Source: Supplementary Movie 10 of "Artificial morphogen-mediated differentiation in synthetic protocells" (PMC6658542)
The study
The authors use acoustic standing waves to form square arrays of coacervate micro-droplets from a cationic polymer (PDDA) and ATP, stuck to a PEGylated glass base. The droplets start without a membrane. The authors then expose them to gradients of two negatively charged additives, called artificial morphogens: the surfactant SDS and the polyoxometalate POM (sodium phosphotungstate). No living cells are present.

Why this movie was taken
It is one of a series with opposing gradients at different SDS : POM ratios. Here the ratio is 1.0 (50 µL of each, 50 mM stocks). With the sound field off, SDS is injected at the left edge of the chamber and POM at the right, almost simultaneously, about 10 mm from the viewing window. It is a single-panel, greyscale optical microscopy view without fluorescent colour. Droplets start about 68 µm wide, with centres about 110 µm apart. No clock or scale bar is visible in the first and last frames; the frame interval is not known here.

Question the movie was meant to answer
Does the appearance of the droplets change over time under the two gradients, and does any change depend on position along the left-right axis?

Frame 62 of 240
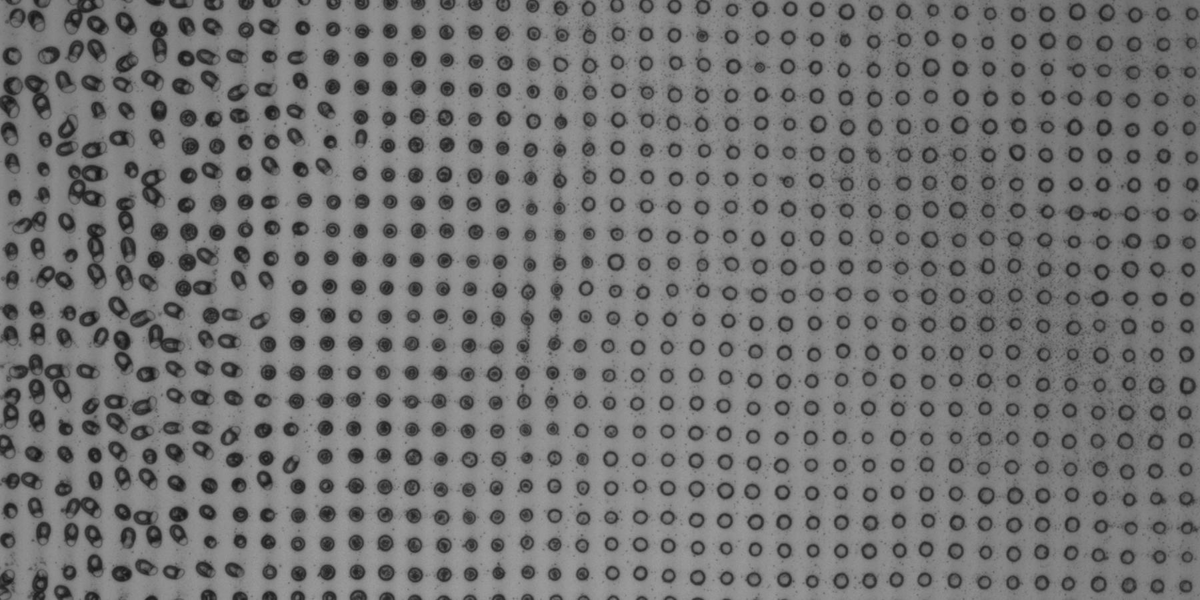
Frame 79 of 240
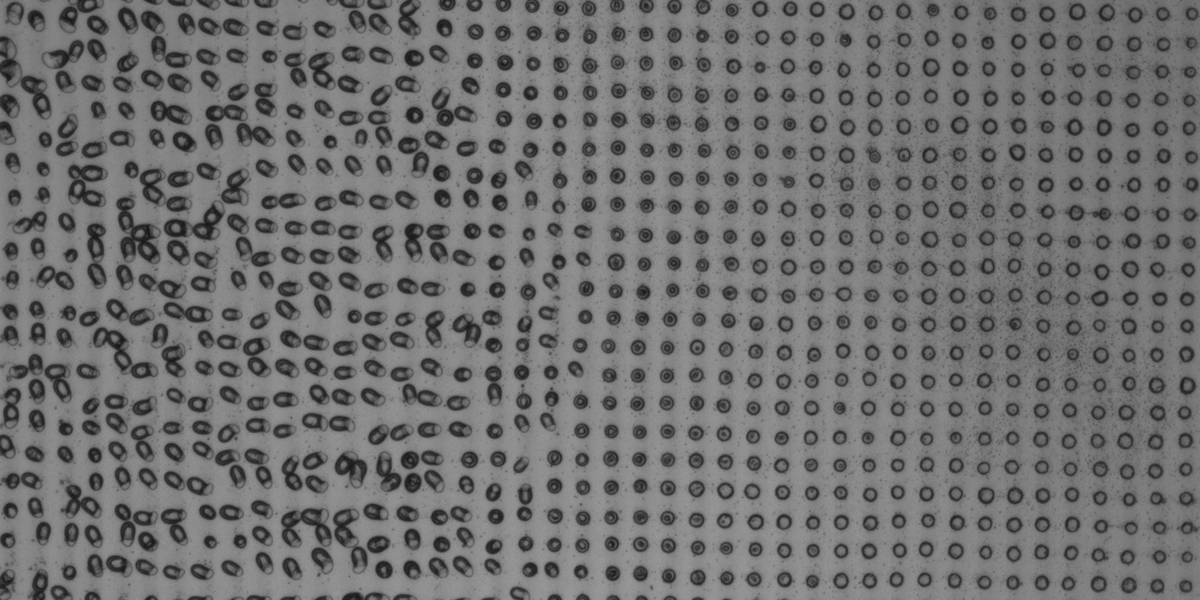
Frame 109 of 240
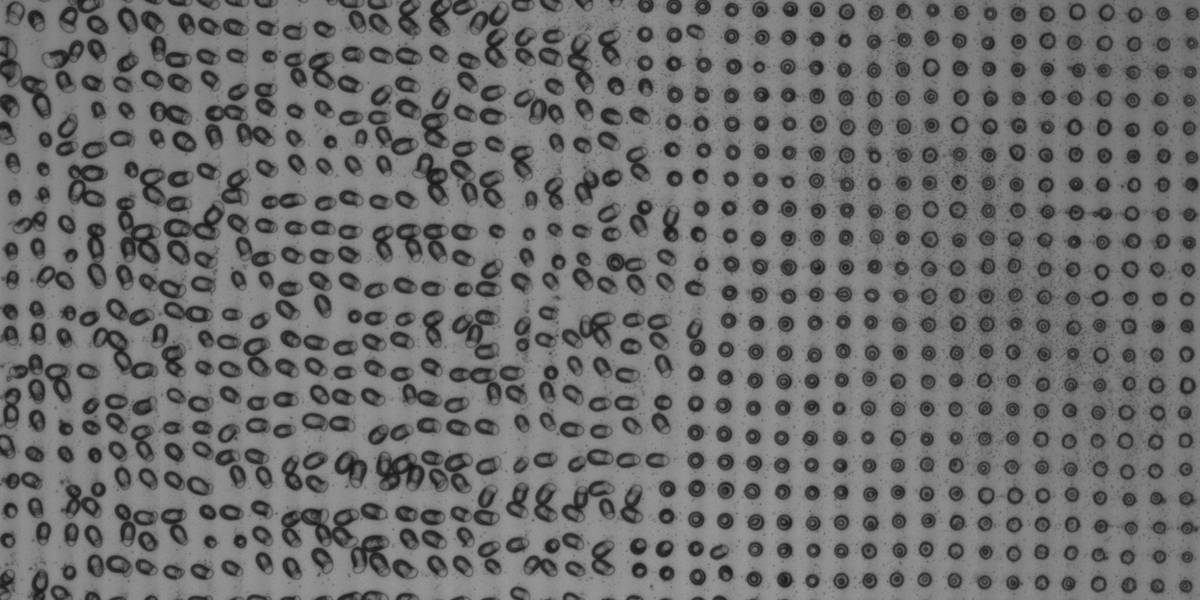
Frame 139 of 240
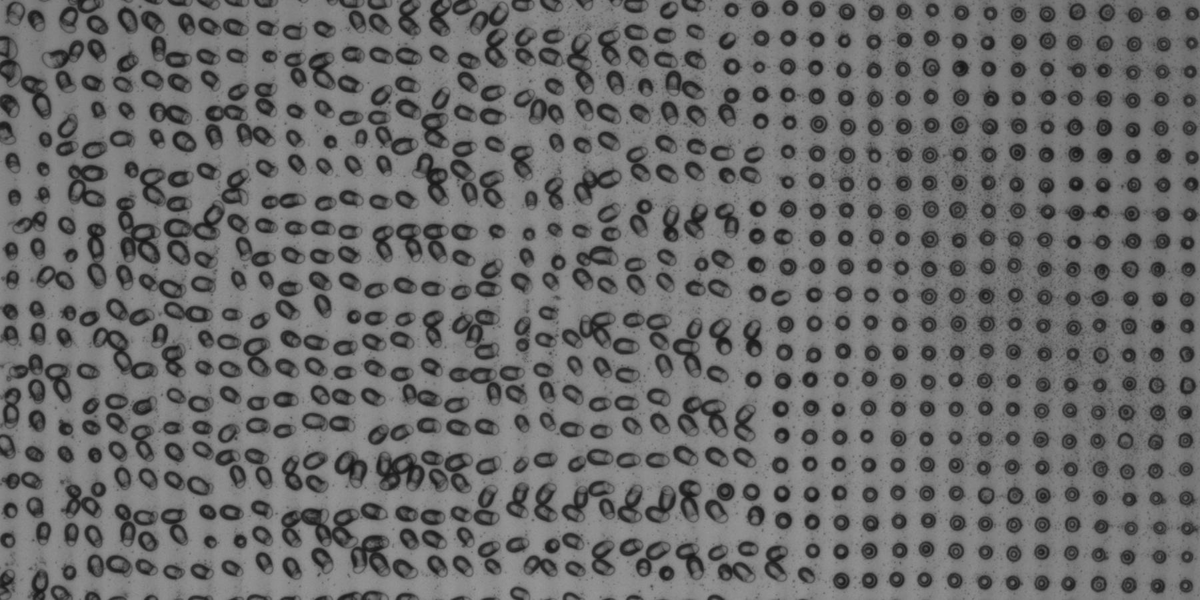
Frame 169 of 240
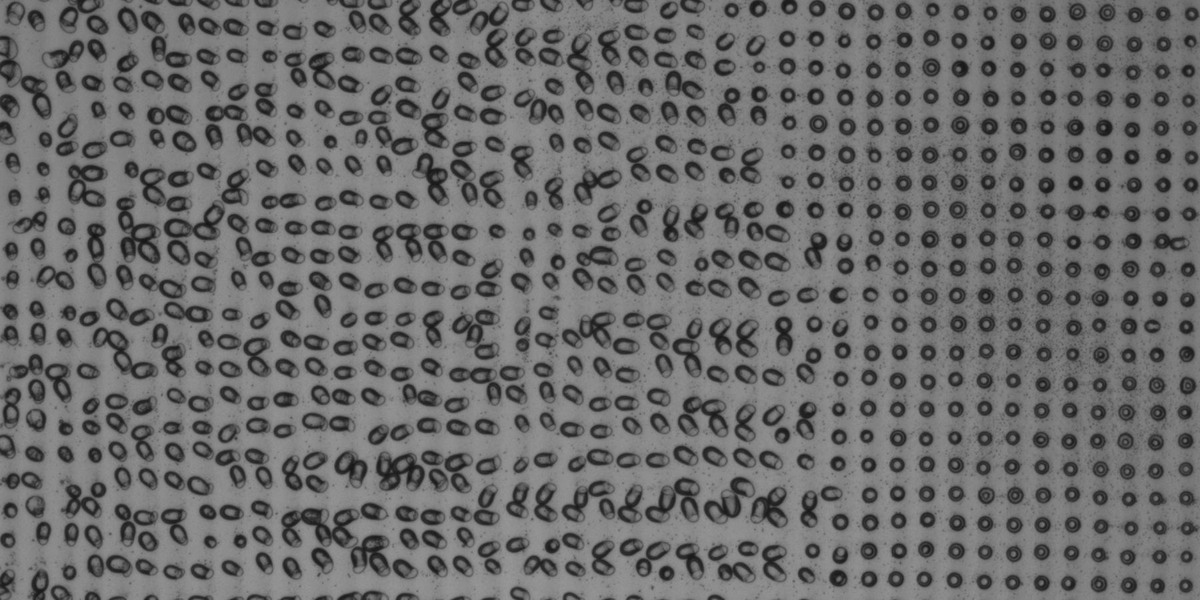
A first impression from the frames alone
The clear cap may be the former glass-facing side, exposed when the body falls over. Seen: round bullseye bodies become side-lying two-part bodies within a few sampled frames, with one thin, nearly background-grey cap opposite a thick wall. They then keep that form. Inference: additive reaches the glass-contact patch poorly, so the wall there could stay thin. When adhesion weakens, the body would tip and show this thin face from the side. This would explain one cap per body, the abrupt appearance of the cap and its location near the old site. A blister growing upward or an open-ended cup are alternatives. If true, substrate contact rather than the chemical gradient sets each protocell's polarity.

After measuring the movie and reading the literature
Clear caps mark where protocells touched the glass
In 161 of 161 clearly fallen artificial cells the clear end lay at the spot where the droplet had been stuck, so it is most likely the old glass-facing end seen from the side, though why that end looks clear was not shown.

The droplets begin as round bodies stuck to glass. As the additives arrive they fill with vacuoles, take on a bullseye look, and topple one after another. Each fallen body has a dark thick-walled lobe and a pale cap. The first reader proposed that the cap is the face that used to sit on the glass.

What is missing comes first. There is no side view, so "glass-facing" rests on geometry. Whether additive failed to reach the contact patch was not tested. A check of whether cap width follows droplet diameter found no clear link (rho = 0.17, n = 130), but its internal control also failed, so it decides nothing.

The geometry is strong. I asked which end of each fallen body stayed at its original site. The pale end did in 175 of 179 bodies, and in 161 of 161 that lay away from the image edge and had clearly moved. Through the fall the thick edge swings out from 7.5 to about 24 px while the cap edge draws in from 8 to 2.5 px; then nothing moves. This is a post toppling about its foot. A cap made at the top would have been carried away.

It repeats in four other movies: 14 of 14, 165 of 177, 133 of 133 and 87 of 88 bodies. In one half-tipped body the clear lobe is sharp in the plane of debris on the glass while the other lobe is blurred. The 2 mM movie makes spherical vesicles and has no such caps.

Much of this is already in the source paper: vertical growth, collapse onto the substrate, adhesion as the cause, no elongated forms in suspension, and an icon with the narrow end on a substrate line. The addition is the count showing that the clear end is the foot.

The causal step is weak. Many pale ends are dark in TNP-ATP in Fig. 3e, which would fit a poor wall, but the one body in Fig. 1e has bright polymer round its small lobe. A newly inflated neck, or membrane formed after release, remains possible.

"Contact rather than gradient sets polarity" needs a limit. Contact appears to set the standing axis. The fall is another matter: bodies go away from the POM side in 105 of 107, 130 of 133, 84 of 88 and 152 of 177 cases, reversing in the one movie with POM on the left, and scatter in the stirred movie. The local front direction did not explain individual falls, and flow is not excluded.

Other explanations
1. Blister grown at the top, then tipped. Predicts the cap is carried away from the site; 161 of 161 go the other way, and focus in one Movie 4 body puts the clear lobe low. Probability 0.03.
2. Neck newly inflated at the glass end, or new membrane formed after release, rather than an old face exposed. Fits the same pivot; lying length is about 1.65 times upright diameter, so growth occurs somewhere. Movie 4 shows a clear disc end-on before tilting, so the lumen predates the fall, but the age of its membrane is unknown. About 0.4 within the main reading; untested.
3. Open-ended cup. A thin rim closes round the cap, and Fig. 1e has labelled material there. About 0.05.
4. Refraction, focus or splice artefact alone. Intermediates, stable end state and several magnifications argue against. Below 0.02. Refraction may still contribute to how pale the cap looks.
5. The gradient sets the standing axis. Stirred Movie 4 still gives the clear lobe at the site in 14 of 14. Low.

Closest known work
Nearest, opened: PMC6658542 (source; passages, Figs 1-5, two supplement pages). Same objects, vertical growth, collapse, adhesion cause, narrow end drawn on the substrate. Left as new: the body-by-body count that the clear lobe stays at the old site, and the fall direction.
PMC9910039 (review, opened by passages): spherical and elongated vesicles on glass; nothing on caps in the matched passages.
PMC8706551 (search opening only): theory of adhered lipid vesicles and budding; no tipping.
PMC6941959, PMC9306657 (search openings only): membrane-bounded coacervate vesicles; no glass-set polarity in the openings.

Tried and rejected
A check returned no output and is not used. The first Movie 8 site map was offset by poor ring segmentation and was replaced. Cap width against initial diameter: no clear link and no positive control. Local front direction against fall direction: not better than shuffled in any useful way. Merged bodies in Movie 4 left only 14 of 25 sites. Absolute times not used.

